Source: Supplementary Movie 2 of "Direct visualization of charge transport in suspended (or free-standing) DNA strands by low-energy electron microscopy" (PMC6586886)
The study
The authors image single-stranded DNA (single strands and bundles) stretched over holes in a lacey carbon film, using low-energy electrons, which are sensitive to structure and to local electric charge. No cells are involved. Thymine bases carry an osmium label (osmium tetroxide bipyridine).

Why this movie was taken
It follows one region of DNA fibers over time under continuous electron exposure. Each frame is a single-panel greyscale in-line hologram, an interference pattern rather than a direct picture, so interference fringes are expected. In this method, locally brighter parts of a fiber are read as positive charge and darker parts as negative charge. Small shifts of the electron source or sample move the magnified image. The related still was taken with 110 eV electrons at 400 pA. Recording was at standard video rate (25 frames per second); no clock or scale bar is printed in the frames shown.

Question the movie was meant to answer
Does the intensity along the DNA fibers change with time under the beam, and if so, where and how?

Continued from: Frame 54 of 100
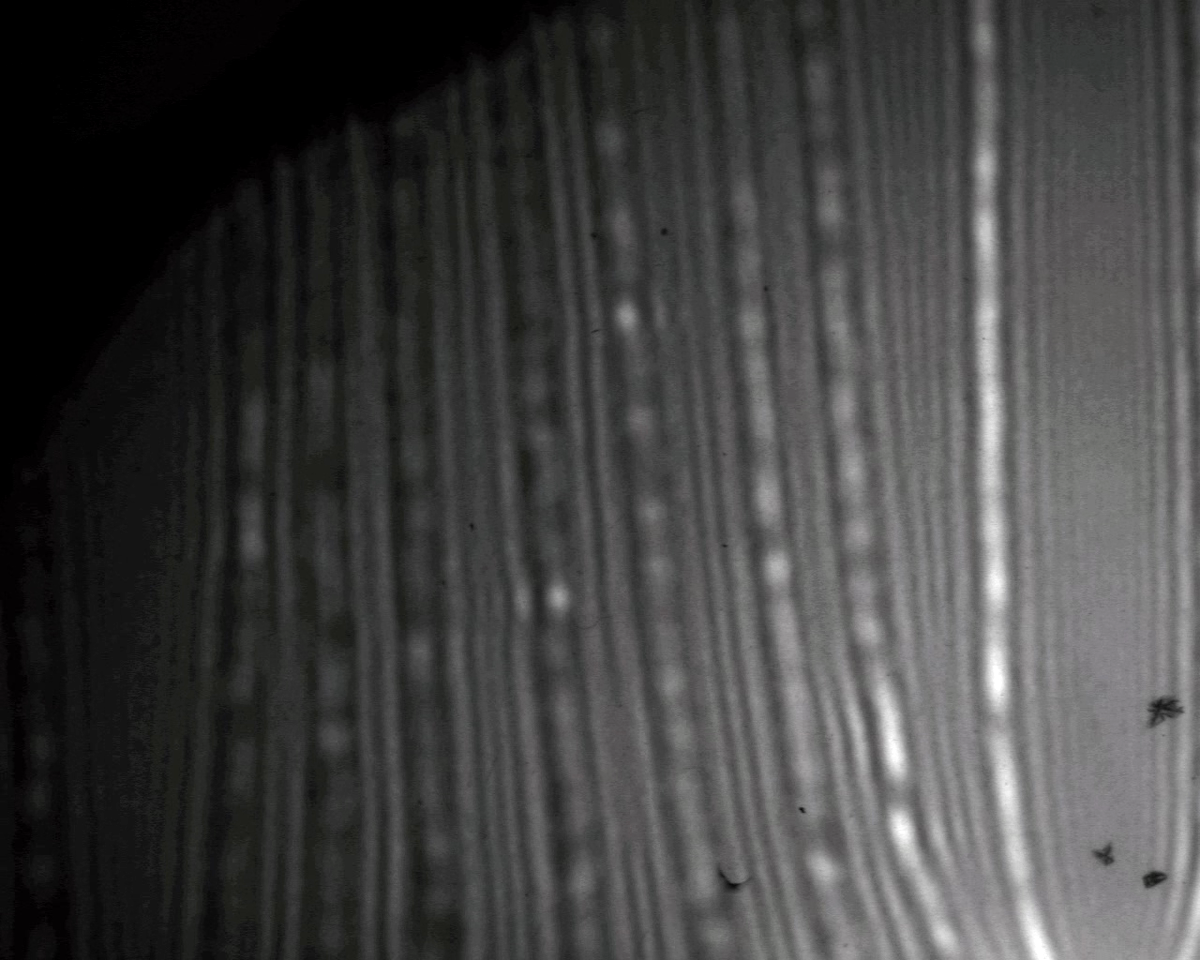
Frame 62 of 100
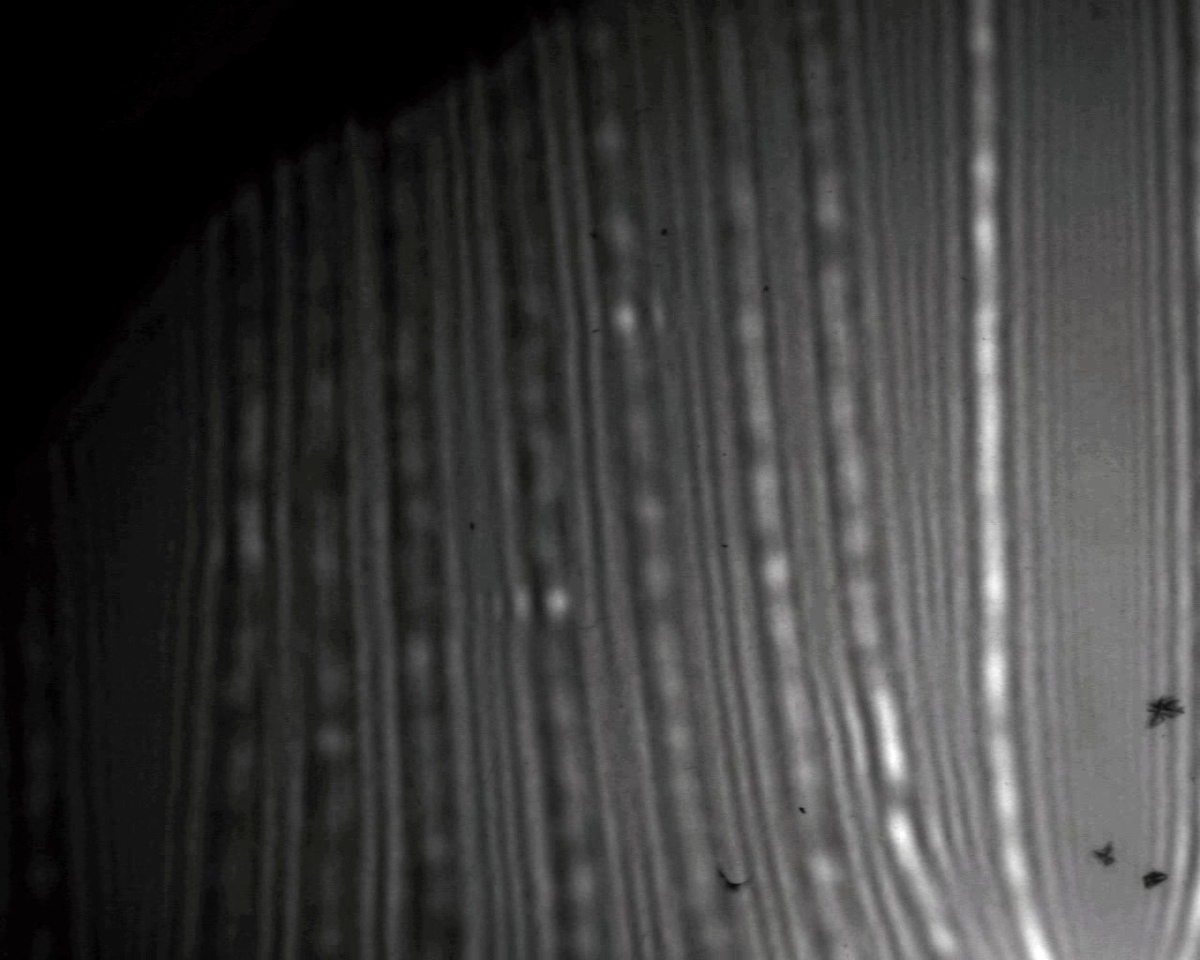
The DNA redistributes apparent charge along a weaker stretch while its strongest sites hold. On the second fiber over from the thick one, the nearly smooth stretch beyond its brightest bead separates into faint beads over the interval, and that brightest bead itself becomes more compact. The method reads the new gaps as less positive, so electrons may have been captured there, although shifted ions or a small rearrangement of the strand could also explain it. The change builds over several frames, as others have, so it looks more like slow local fluctuation than a sudden switch.

The thick fiber's neighbour does not confirm the candidate switch in my last note: the bead nearest its upper bright segment softens again, so I would now treat that as fluctuation. On the third fiber over, a bead beyond the isolated spot also fades. The two bright segments, their dark gap and both isolated spots remain. One spot's side lobe strengthens late, which may reflect better fringe contrast rather than added charge. Nothing visibly travels between beads.

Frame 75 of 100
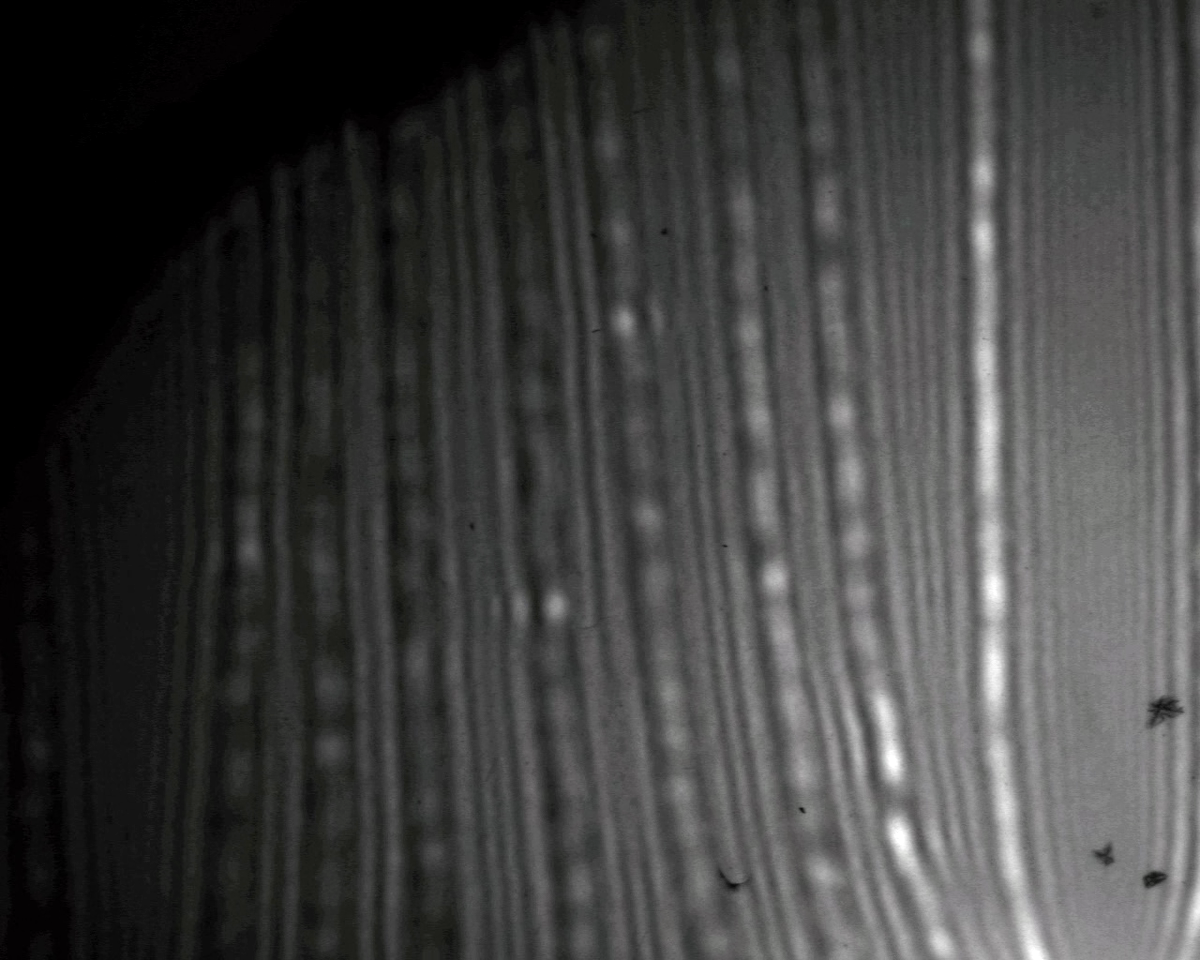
The thick DNA fiber now shifts apparent charge within one of its strong beads. In the bead closest to the curve, the part toward the carbon edge brightens while the opposite part dims, so its centre begins to move along the fiber although the bead above it stays put. The balance of positive charge has probably moved over a short distance, through electron capture on one side and loss on the other or by ion migration; a small rearrangement of the bundle would look similar. On its neighbour, the middle of the upper bright segment dims by about 6% between frames 71 and 73, leaving both ends bright, and the flanking fringes weaken too. The dark gap, the lower segment and both isolated spots hold.

Weaker sites change in opposite directions: a bead on a thin strand far from the thick fiber fades, while the strand beyond it gains a bead next to an existing one. On the third fiber over, a faint bead farther along appears midway and lasts. Opposite changes under the same beam argue against a simple loss of illumination.

The segmentation I reported on the second fiber over softens again, so it was probably fluctuation, although that fiber's brightest bead stands out more strongly. No bright feature passes from one bead to the next.

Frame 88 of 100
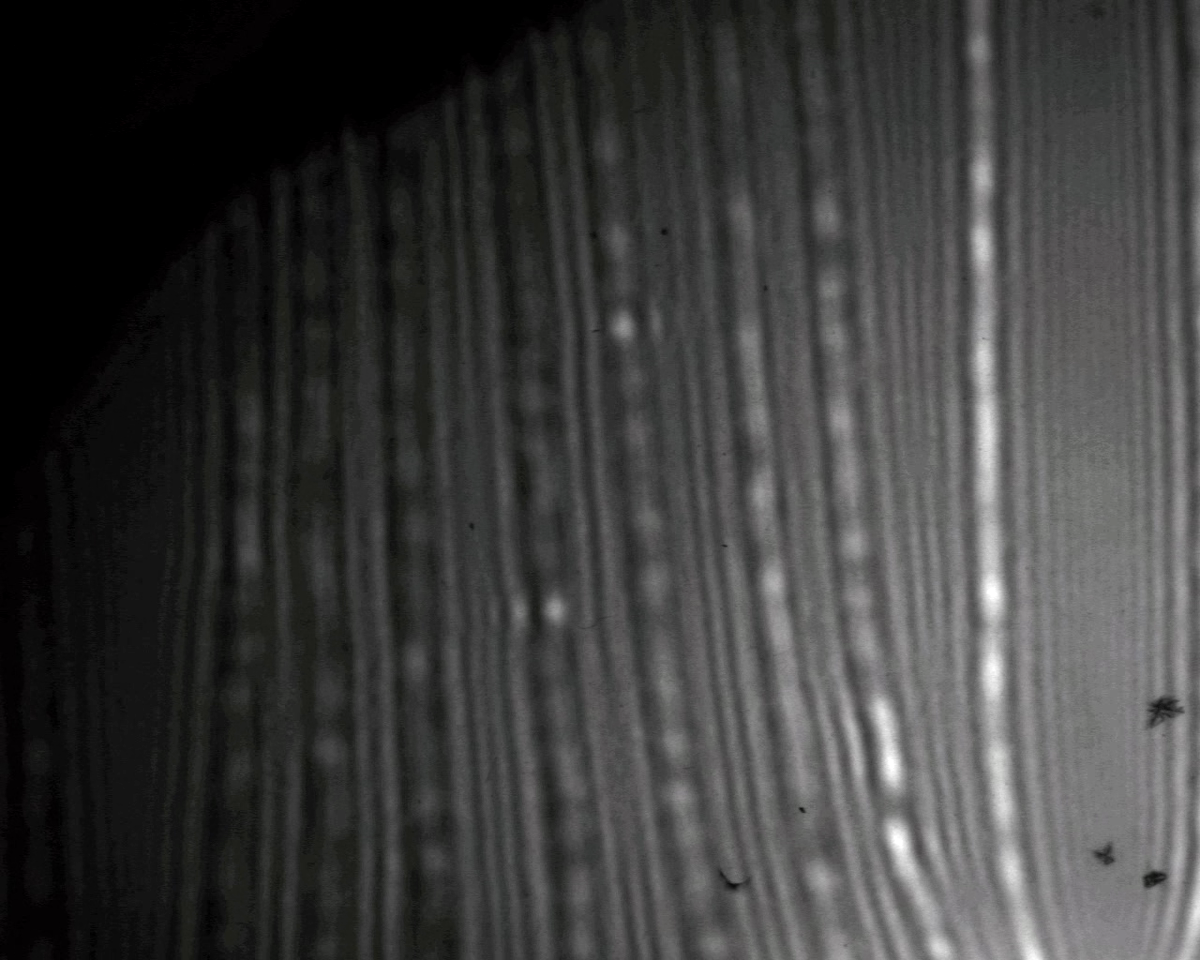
The DNA reverses one recent change and loses apparent charge at another site. On the thick fiber's neighbour, the dimmed middle of the upper bright segment recovers by about the middle of the interval, and the flanking fringes recover with it. That dimming was therefore temporary; electron capture followed by renewed electron loss, or a reversible base or ion shift, could explain it.

On the second fiber over, the brightest bead stays distinct early, then fades within a few frames around frame 82, and the dim gaps on both sides of it fill. It stays weaker to the end, so the charge there now reads as more evenly spread: less positive at the bead and less negative beside it. Electron capture at the bead with loss beside it would fit, though a small structural change would also reduce the contrast. The bead that had appeared on the third fiber strengthens further and lasts, so some weak sites gain while others lose.

The dark gap and both isolated spots persist, and the thick fiber's bead closest to the curve completes its short shift toward the carbon edge and keeps it. Recovery at one site alongside fading at another again argues against uniform illumination change or steady charging, and no bright feature travels between sites.

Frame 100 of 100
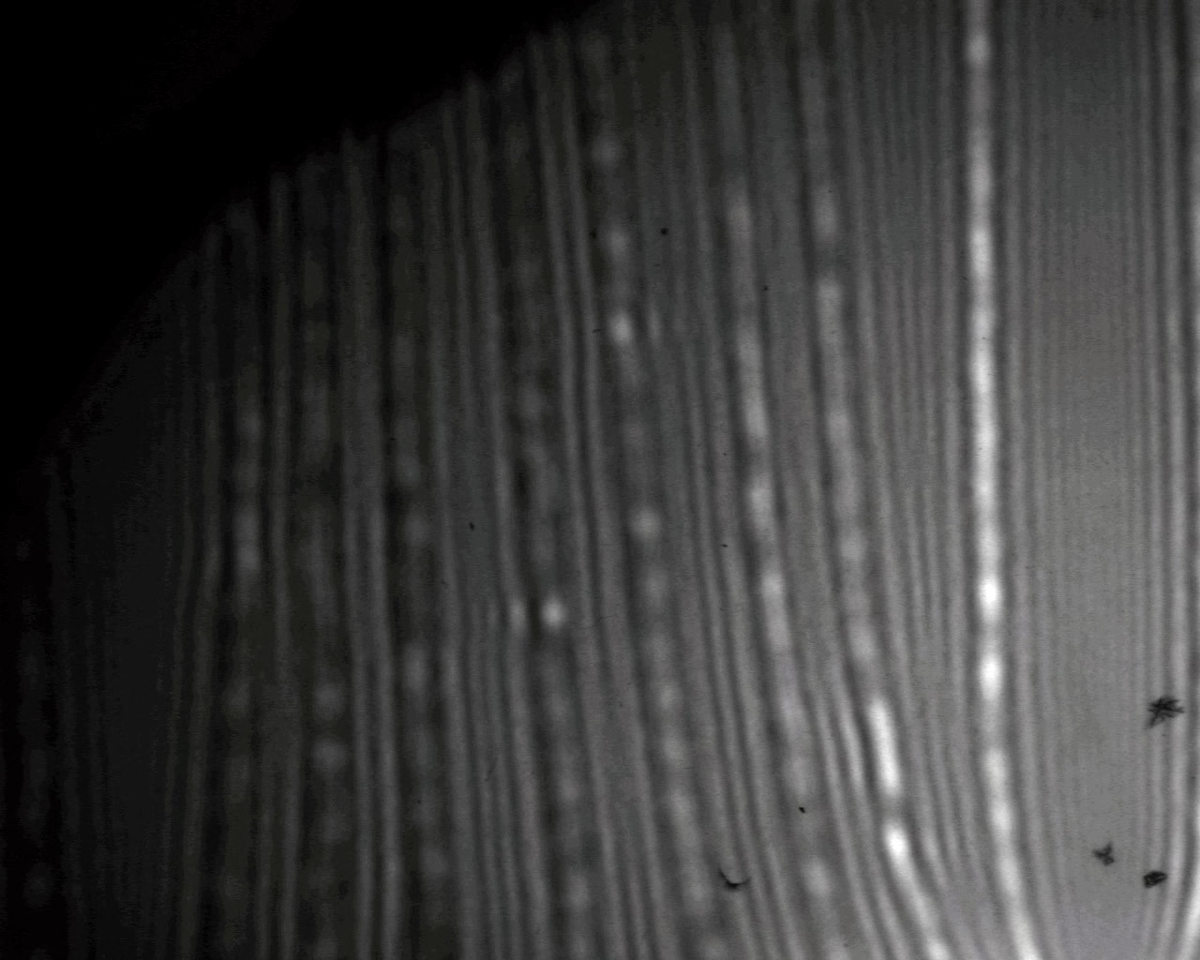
The DNA ends the movie with weak sites still changing and most strong sites holding. On the third fiber over from the thick one, a faint bead beyond the isolated spot becomes compact and brighter during the interval and stays so, reading as more positive, while a bead farther along the same strand blurs. Electron loss at one site and capture at the other could explain this, as could local base or ion shifts; no bright feature travels between them. On the thick fiber's neighbour, one weak bead fades into its surroundings.

Both isolated spots and the dark gap persist, as do the thick fiber's beads before its curve. The bead closest to the curve becomes more compact at the place it shifted to, so that redistribution lasts to the end of the movie.

Over the whole movie, intensity therefore changes locally and often reversibly, without a uniform drift in charge or visible strand breakage. That fits site-by-site trapping and release, with short shifts between adjacent sites, but intensity alone cannot exclude small structural rearrangements.

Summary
Single-stranded DNA, alone or bundled, hangs taut in vacuum, with no water to screen its charge. Slow electrons can be captured or knock out secondary electrons, so each stretch can gain or lose charge, while poor conduction probably keeps it local. On the method's reading, the fibers already carried uneven charge at frame 1, and weak beads began to change by about frame 10. The thick fiber's bead before its curve blurred by frame 26 and re-formed by frame 33 beside a smaller one that soon merged back. Weak beads kept fluctuating over several frames each. From about frame 67 the thick fiber's next bead shifted toward the carbon edge by about a fifth of the bead spacing, and it kept that place. The middle of the neighbour's upper bright segment dimmed near frame 72 and recovered by about frame 83; the second fiber's brightest bead faded near frame 82. The dark gap between bright segments persisted, and no strand visibly broke. If these are consecutive video frames at 25 per second, all this took about four seconds.

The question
Partly answered. Intensity along the DNA does change under the beam, locally and in both directions, typically by about a tenth of the local brightness. After drift correction, these slow changes are at least twice those measured along unbeaded lines and bare background in the same frames. The clearest cases are the second fiber's bead, distinct at frame 75 and blended by frame 88, and the thick fiber's blurring, re-forming and shifting beads. The third fiber gains a lasting bead between frames 62 and 88. Most of the initial pattern survives, moving with the common drift. Opposite changes at nearby sites argue against a global illumination effect, although overall brightness also flickers. No feature was seen to travel from bead to bead. Charge gain and loss fits, but base, ion or bundle rearrangement could look the same, and without a beam-off control the beam is not proven to be the cause.

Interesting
1. Many beads fade and return at the same places: the third fiber's bead that is compact at frame 100 occupies a site visible from frame 1, and the thick fiber's blurred bead re-forms where it was. The DNA may hold preset charge traps, at bases, osmium tags or bound ions. The thick fiber's shifting bead shows that positions are not all fixed; it may have two neighbouring traps. I am moderately confident in the recurring positions, less in the cause. Traces at several beam currents, with known sequences and unlabelled controls, would test this.

2. Two compact spots with side lobes stay on their strands throughout, with no lasting change in brightness clearly above noise. They could be osmium clusters or adsorbed salt, with or without trapped charge; on graphene, charged adsorbates give bright spots with concentric fringes (PMC12755077). I am confident they persist, unsure what they are. Osmium-free DNA, energy series and elemental mapping would help.

3. The strands stay visibly continuous, although electrons of 5 to 10 eV break DNA in other experiments (PMC6981450). Earlier holography kept DNA under low-energy electrons for 70 minutes without noticeable change at 1 nm resolution (PMC7412140), so four seconds is a weak test. Bundling may also hide single breaks. My confidence is low about breakage, because a nick inside a bundle would be invisible. Longer exposures of verified single strands, scored for breakage against dose, would test it.

